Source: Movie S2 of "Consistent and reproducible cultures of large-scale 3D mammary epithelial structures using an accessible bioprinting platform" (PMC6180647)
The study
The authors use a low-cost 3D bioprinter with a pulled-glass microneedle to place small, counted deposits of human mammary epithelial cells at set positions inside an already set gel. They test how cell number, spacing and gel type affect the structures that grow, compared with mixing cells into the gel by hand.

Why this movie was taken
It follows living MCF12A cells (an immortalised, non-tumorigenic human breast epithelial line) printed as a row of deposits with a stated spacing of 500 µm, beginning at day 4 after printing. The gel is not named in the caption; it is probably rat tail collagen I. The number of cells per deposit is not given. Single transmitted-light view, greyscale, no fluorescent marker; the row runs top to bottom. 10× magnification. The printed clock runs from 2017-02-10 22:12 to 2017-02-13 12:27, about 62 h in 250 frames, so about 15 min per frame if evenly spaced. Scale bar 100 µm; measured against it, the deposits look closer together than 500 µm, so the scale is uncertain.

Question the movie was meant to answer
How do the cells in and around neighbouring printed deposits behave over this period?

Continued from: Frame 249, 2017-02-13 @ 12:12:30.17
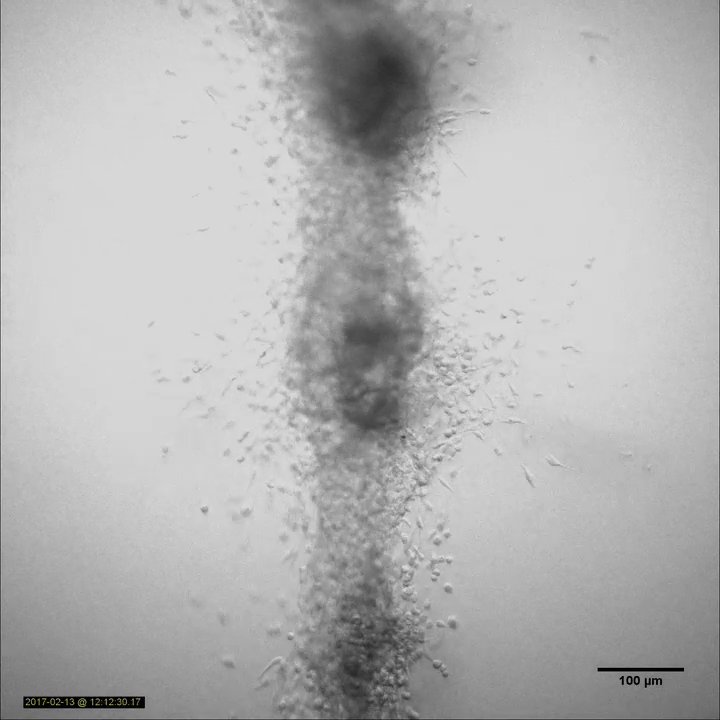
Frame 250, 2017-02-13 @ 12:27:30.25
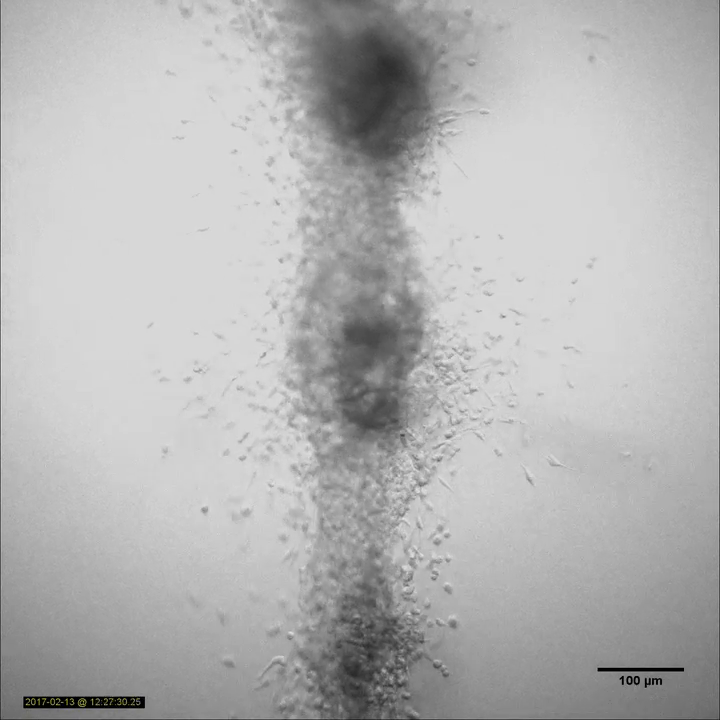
The joined tissue holds steady through this last quarter hour, and only cells at its margins adjust. The cores keep their spacing, both bridges stay filled, and the middle core keeps its paler patch between two dense parts. On one flank of that deposit, a spindle becomes thinner and seems to reach farther inward, probably by extending a process along the matrix, though focus could contribute. The larger spindles below it and the upper deposit's outgrowths barely change, so their grip outlasts this interval.

Over the 62 hours, the neighbours therefore joined by populating the gaps, not by hauling one another together. The cores were not emptied to do it: they darkened too, and light absorbed along the visible row rose by about 80 percent, which suggests added cells, although darkness is not a cell count. Division, seen in several flank cells, and migration both took part, perhaps with arrivals from deposits beyond view and guidance by tensed matrix, although no fibres were resolved. Cell–cell adhesion may stabilise the bridges, but without a marker this movie cannot show junctions, or whether the cord is a cohesive epithelium or densely packed cells. Individual cells still disperse at its edges, so joining has not ended migration.

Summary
MCF12A cells link neighbouring deposits by populating the gel between them, by crawling and dividing, while others disperse singly. In other work, mammary epithelial cells reorganise and follow collagen fibres (PMC3972096), and MCF-12A colonies shed motile, vimentin-positive cells from their edges (PMC5859508); no fibres or molecules are resolved here. At the start (10 Feb, 22:12), cells already nearly fill the upper gap, but only a short file spans the lower one. By 11 Feb, 07:42, cells form a loose file there, and by 21:42 both gaps carry continuous traffic. By 12 Feb, 05:42, the upper bridge merges with the middle deposit, below whose core a second dense mass builds; by 13:42 the lower bridge is a broad band. The joined tissue then thickens, its cores distinct and no closer together. The cores darken too, and light absorbed along the row rises by about 80 percent over the movie, so the bridges did not fill by emptying the cores. Throughout, marginal cells switch between compact and spindle shapes, over minutes to hours.

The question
Neighbouring deposits join through a cell-filled cord, while cells around them keep moving individually and dispersing sideways. The movie answers this clearly for overall arrangement: the frames at 10 Feb 22:12, 11 Feb 07:42 and 21:42, 12 Feb 05:42 and 13:42, and 13 Feb 12:27 show the gaps fill while the cores keep their spacing. It answers only partly how. It cannot apportion migration, division and arrival from beyond view, show whether cells cross from one deposit to another, or establish cohesive junctions or a lumen. Cells already lay along the row at the start, and there is no isolated deposit for comparison, so neighbour-directed movement remains unproven. In later work from this platform, MCF-12A cells are described as moving between print locations and continuing to move within organoids (PMC6522494), which fits. The study's day 7 MCF12A movie instead shows a smooth-edged branch reaching a neighbour, so the loose traffic seen here may be an earlier mode of joining. Core spacing reads only about 290 to 360 µm on the printed bar against a stated 500 µm, so true distances and speeds may be about 1.5 times those given.

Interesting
1. Isolated cells divide, separate and crawl on. One far out rounds up and becomes two at 12 Feb 03:27, and a daughter does the same at 20:57, about 17.5 hours later; that second pair then moves back toward the row. Proliferation and motility may therefore not require contact with the cord. Confidence is high for the divisions, lower for lineage. Nuclear labelling with three-dimensional tracking would test this.

2. The middle deposit gains a second dense mass below its core (evident by 12 Feb 13:42), and the paler patch left between them becomes clearer on 13 Feb (05:42 to 12:27). This could mean incomplete filling, outward cell movement, death or an early cavity. The change is fairly certain, its cause is not. Optical sections with a death dye, actin and polarity markers would separate these.

3. Spindles on one flank of the middle deposit lengthen, shorten and lengthen again (12 Feb 05:42, 13:42 and 21:42), and a spindle near the lowest rounds up, apparently divides and re-extends (11 Feb 19:57 to 20:42). Non-tumorigenic cells may thus switch reversibly between matrix-gripping and compact states, partly for mitosis. Confidence is high for population shape, lower for individual cells. Collagen reflection imaging, sparse labelling and washout of a myosin or integrin inhibitor would test whether matrix tension controls this.

